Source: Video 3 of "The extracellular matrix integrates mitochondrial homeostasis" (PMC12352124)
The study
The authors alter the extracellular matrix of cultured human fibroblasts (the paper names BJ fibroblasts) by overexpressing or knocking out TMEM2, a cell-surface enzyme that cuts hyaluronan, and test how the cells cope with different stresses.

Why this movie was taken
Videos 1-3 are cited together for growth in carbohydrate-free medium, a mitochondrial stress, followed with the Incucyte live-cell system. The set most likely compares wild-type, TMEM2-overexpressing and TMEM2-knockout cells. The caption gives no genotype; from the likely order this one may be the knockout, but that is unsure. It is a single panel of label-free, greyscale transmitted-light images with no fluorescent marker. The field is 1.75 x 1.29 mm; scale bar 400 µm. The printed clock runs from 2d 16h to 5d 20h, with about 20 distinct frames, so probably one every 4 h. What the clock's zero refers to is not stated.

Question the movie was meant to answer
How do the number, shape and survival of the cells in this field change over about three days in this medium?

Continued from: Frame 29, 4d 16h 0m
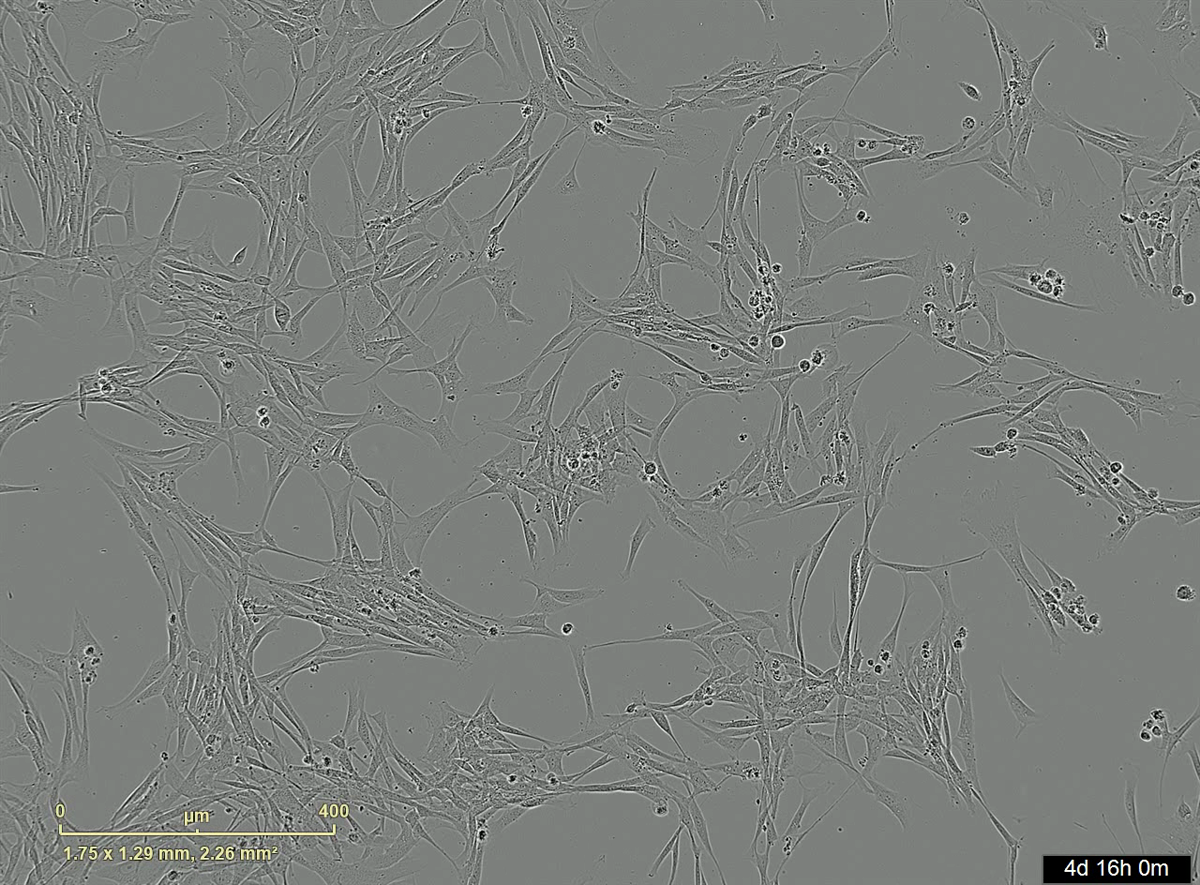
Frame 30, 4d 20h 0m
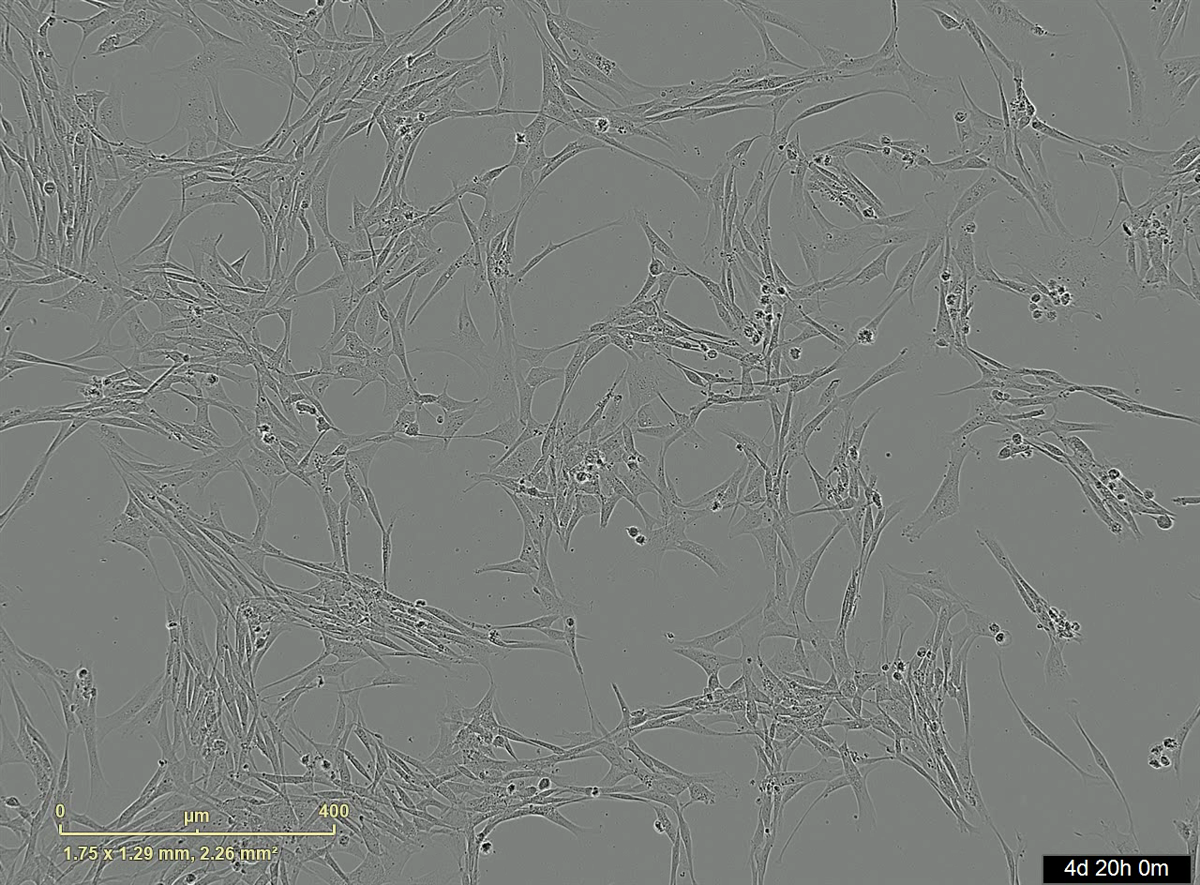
The fibroblasts keep trading contacts, and some links now join groups that were separate. A single thin cell spans the gap between the tip of the lower-left bundle and the lower network, completing the approach seen at 4d 16h. Higher up, another long cell now runs from the upper cord to the upright central strand. Meanwhile the bridge from the central bundle to its right-hand neighbour has parted, and the long arm below it is gone. Local making and breaking, without overall tightening, fits continuing motility and actomyosin pull, so usable ATP persists.

The smooth round cells by the central bundle and the group below have left those places. Beside the lower one, two small, dark round bodies now lie in open space. They could be daughters or a detached, fragmenting cell; with four hours between frames, neither is established. The ragged granular mass, still not cleared, has moved about 75 µm away from the central bundle beside a long, stretched cell, probably as its cargo. Near the right-hand cords, the spindle carrying a rounded cluster appears broader, with its passengers loosened, so it has probably respread. Rounded cells show no surge. Spread cells cover slightly more of the field, about 77% against 75% at 4d 16h, too small a step by itself to call growth.

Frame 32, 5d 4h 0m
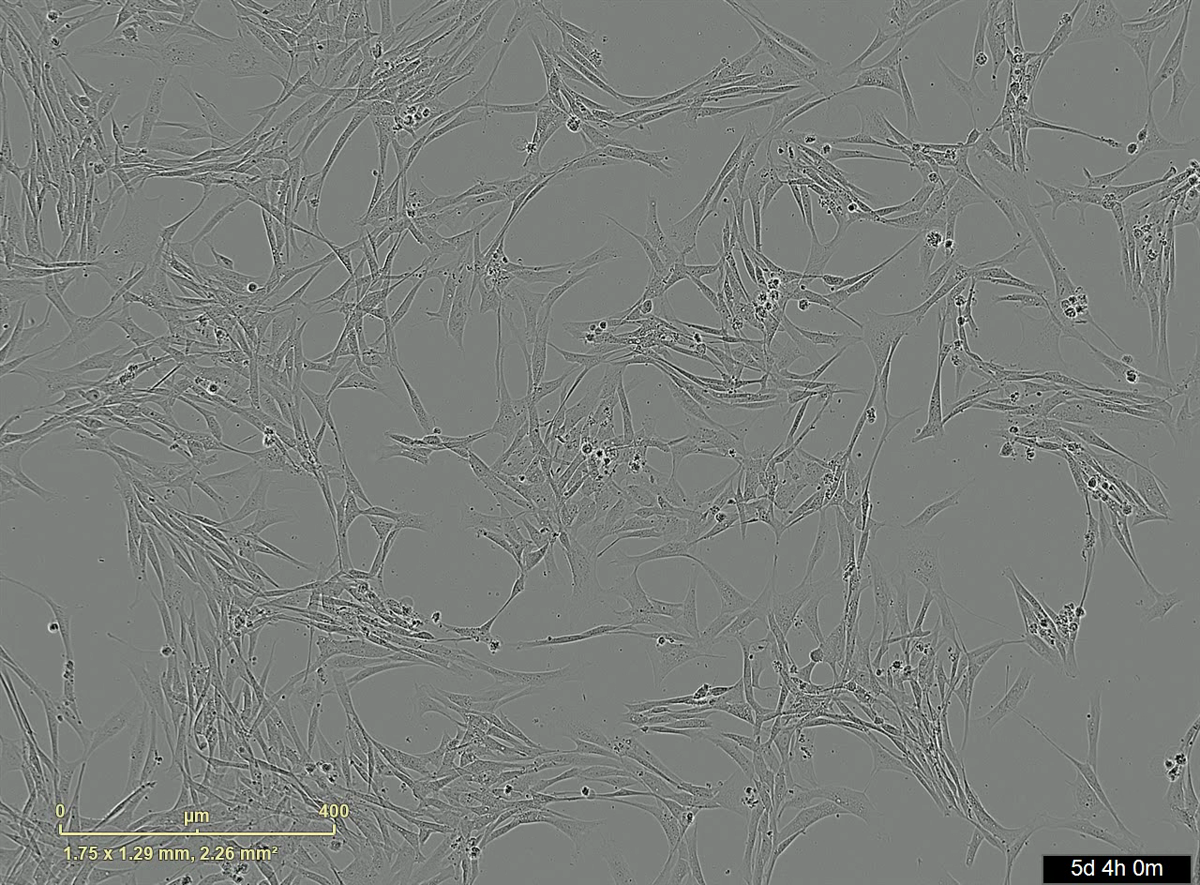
The attached fibroblasts now reclaim open space while still swapping partners. In these eight hours they go from covering about 77% of the field to about 81%, with gains on the left, in the middle and on the right. Redistribution within the field would not raise all three, so new spreading, division or cells entering from outside must contribute. Making this extra adhesive contact needs usable ATP, presumably still from respiration.

Individual bridges remain passing contacts. The thin cell joining the lower-left bundle to the lower network let go within four hours, and the bundle's tip has instead linked up to the central group, whose lower margin now spreads into former open space. The cell that ran from the upper cord toward the central strand has also parted and ends in a free, broad tip.

Right of the central group, the ragged granular mass has travelled roughly 170 µm in eight hours along long, spread neighbours. A dead or dying cell cannot crawl that far, so living cells probably carry it. The loosened cluster by the right-hand cords has split, and its larger part rides a stretched cell.

The two small round bodies below the central group have gone. By 5d 0h broad, flat cells lay where they had been and no debris remained, which leans toward respreading daughters, though neighbours could have moved in. No wave of rounding appears.

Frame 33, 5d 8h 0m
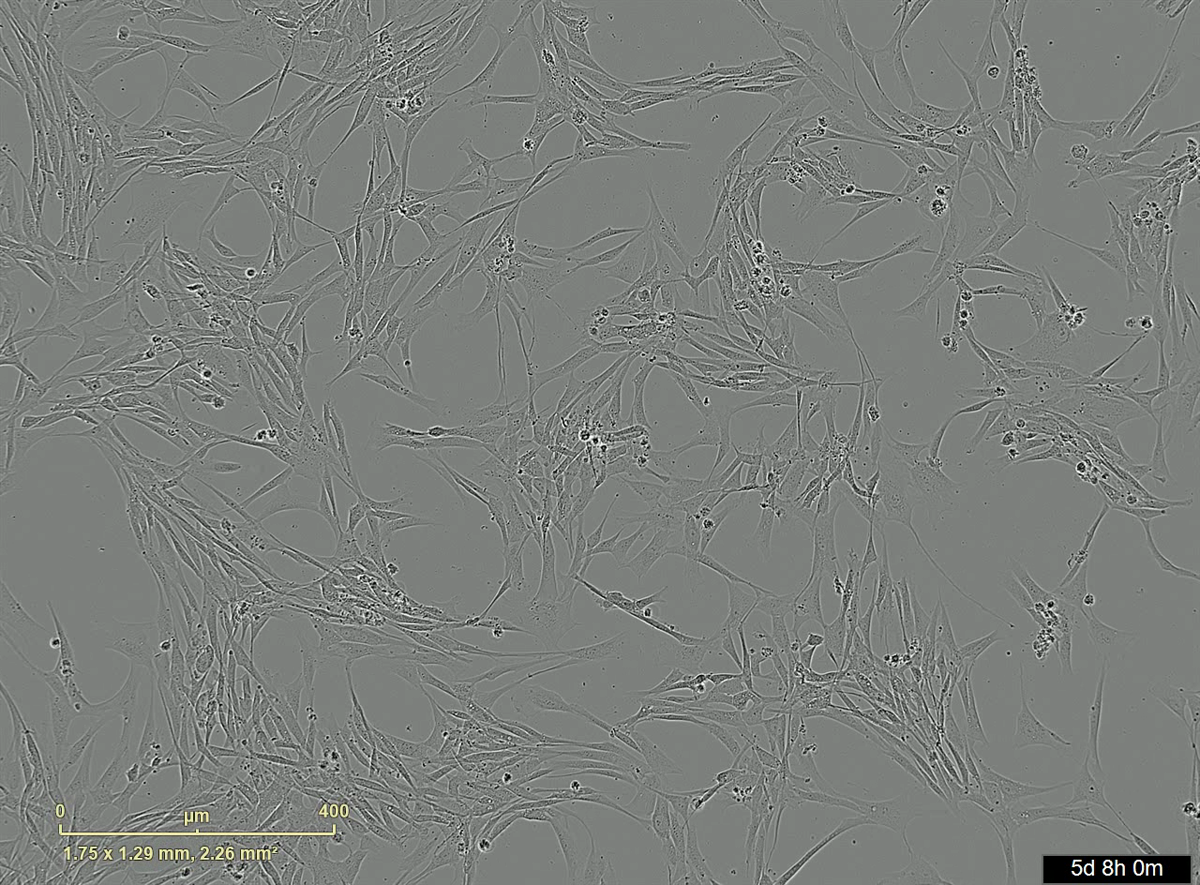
The fibroblasts release one bridge and build another contact within four hours, so spreading still accompanies pulling. Right of the central bundle, a broad, flat cell had tied the vertical strand to the upper right-hand cord. That connection is gone, leaving a wider gap, a free spread foot on the cord's side and thin processes toward the bundle. Below, where a lone spindle lay in open space, there are now broad, very flat cells, one with a long, thin trailing arm. An arching cell from the right-hand cord reaches them. The spindle may have flattened or neighbours moved in; either requires new adhesion.

A granular round body on the vertical strand barely moves while its surroundings change, whereas the two rounded cells by the upper cord shift together by about 45 µm. This difference fits passive cargo, whose movement depends on the living cell holding it. Rounded clusters persist without a clear surge, and new flat area need not mean more cells.

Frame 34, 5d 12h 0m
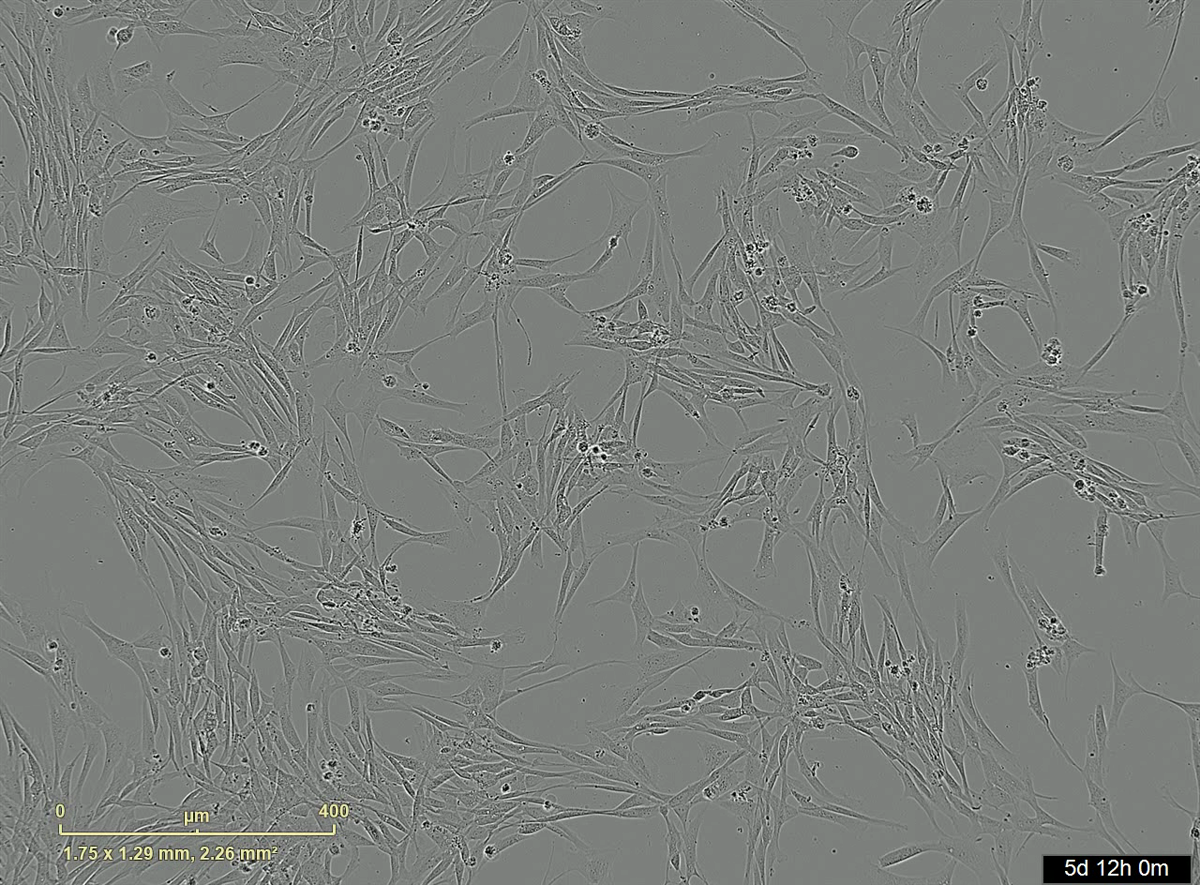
The attached fibroblasts retract some spread areas while re-forming older links, so the network keeps reorganising rather than failing. Between the upper cord and the central strand, where a link had parted by 5d 4h, a long cell again spans most or all of the gap. Beside the right-hand ring, the broad cell under a rounded cluster appears to have narrowed into a taut spindle. Its cargo, shifted about 60 µm, is now a compact clump near the spindle's tip. Actomyosin contraction with adhesion release would explain both changes, though cell exchange remains possible.

The very flat cells below the right-hand cord have also thinned out, and their long trailing arm is gone, so that spreading was temporary. Near the upper right-hand cord, one smooth cell has become round with a short tail. It may be rounding to divide, detaching or dying; one frame cannot decide. Rounded cells show no clear surge, which argues against synchronous energy collapse. Despite these local retractions, attached cells cover about 84% of the field, against 82% four hours earlier, so filling of the gaps continues, most clearly on the left.

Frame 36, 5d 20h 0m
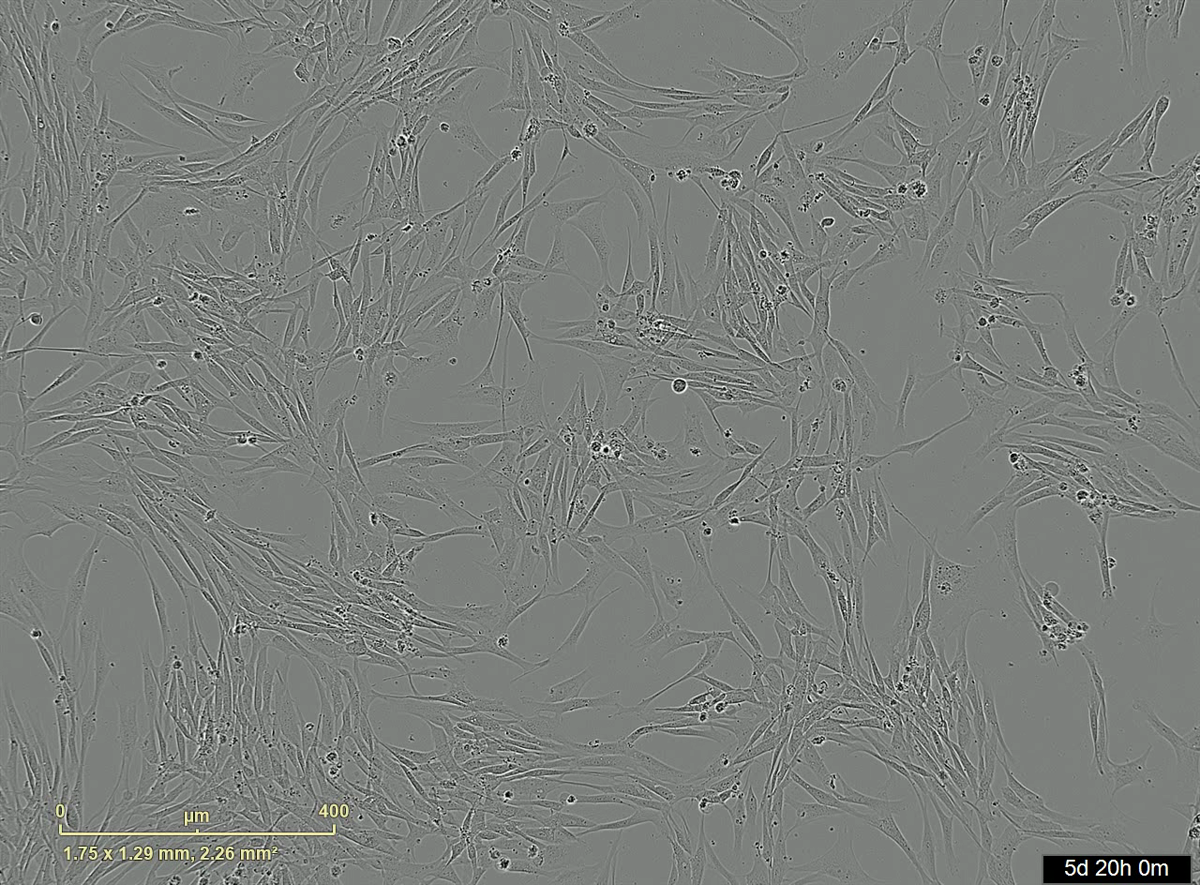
The fibroblasts end the recording still crawling, spreading and pulling. At 5d 16h the space between the vertical strand and the right-hand cord holds only separate spindles; four hours later a long, thin cell spans it, rebuilding roughly the link lost by 5d 8h. Farther down, a broad, very flat cell with granules near its centre now lies beside the lower network. Taut bridging and flat spreading both need new adhesions and usable ATP, presumably still from respiration.

The round cell with a tail is no longer there; a dark oval body nearby could be it, but no daughter pair is evident. A smooth, bright-rimmed round cell is new beside the central group, and could be dividing or dying. At lower right, the carried clump has lengthened and re-compacted, with a pale bubble beside it that may be a bleb from a dying cell.

Over these 76 hours the culture takes a partial loss and then recovers. Rounding peaked around 3d 0h and subsided, the attached cells gave up a little ground until about 4d 8h, and since then they have gone from covering about 73% of the field to 87%, packed as more slender, closely set spindles. Net growth is likely, though spreading and cells entering the field can contribute. This shows that many cells tolerate the medium, but cannot assign that to TMEM2.

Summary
Fibroblasts stay spread by gripping the substrate and pulling on it with actomyosin. In carbohydrate-free medium, the ATP for this presumably comes from mitochondria burning amino acids and fats. The recording starts at 0d 0h, before the first note, and until 2d 0h the cells expand from about half of the field to nearly four-fifths. Rounding then begins at about 2d 4h to 2d 8h, peaks around 3d 0h and levels off, so part of the culture dies or detaches within about a day while most cells stay attached. Survivors draw into elongated cords around smooth-edged gaps, and their coverage drifts down from about 78% to 73% by 4d 8h. Bridges form and part within hours, so the network is continually rebuilt by crawling cells, which probably also carry dead neighbours. From 4d 8h to 5d 20h coverage climbs to about 87% in all parts of the field, while rounded cells stay below their peak. The system takes a partial loss, holds, and then recovers.

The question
The movie answers most of it. Survival: a bounded wave of rounding, then no second one. Shape: flat, loosely arranged cells (2d 16h) become slender, aligned spindles (3d 16h onward). Number: attached cells very likely increase after 4d 8h, but coverage is not a cell count, no division is confirmed, and spreading or immigration could contribute.

The two companion videos frame this result. In Video 1 nearly the whole layer rounds up between about 2d 8h and 2d 16h, and only scattered spindles remain attached at the end. In Video 2 no such wave occurs, and the cells approach full coverage by 3d 8h. This panel is intermediate, with rounding starting at about the same time as in Video 1. The three conditions therefore differ mainly in how many cells survive a common challenge. Because the genotypes are not stated, and each condition is one field, the difference cannot be assigned to TMEM2 here.

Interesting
1. Death starts at nearly the same time in this panel and Video 1, after two days of expansion, yet affects only a minority here. Reserves may run out, or the medium may change, at about 2d; that is a guess. The survivors may have adapted to respiration, or may have differed beforehand, as in a mixed population. My confidence in the partial wave and recovery is high, and in either cause low. Time-lapse with nuclear and death dyes, oxygen-consumption measurements and re-challenge of the survivors would separate these.

2. Living cells appear to transport dying ones. One large rounded cell becomes a ragged mass by 4d 8h, then moves about 170 µm along spread neighbours between 4d 20h and 5d 4h. This could concentrate remains for uptake. I am fairly sure of passive carriage, but not of engulfment. Annexin V and pH-sensitive labelling of dying cells would test both.

3. Survivors here form cords with arched borders whose links break and re-form in roughly four hours, whereas Video 2 cells form a nearly continuous aligned sheet. Lower density after the loss could explain this by itself. A hyaluronan coat that weakens grip is another possibility: in tumour cells, losing TMEM2 impairs adhesion to hyaluronan-rich substrates (PMC8042168), although whether human TMEM2 cuts hyaluronan itself is disputed (PMC10276149). Matching density across genotypes, with traction-force microscopy and added hyaluronidase, would test it.

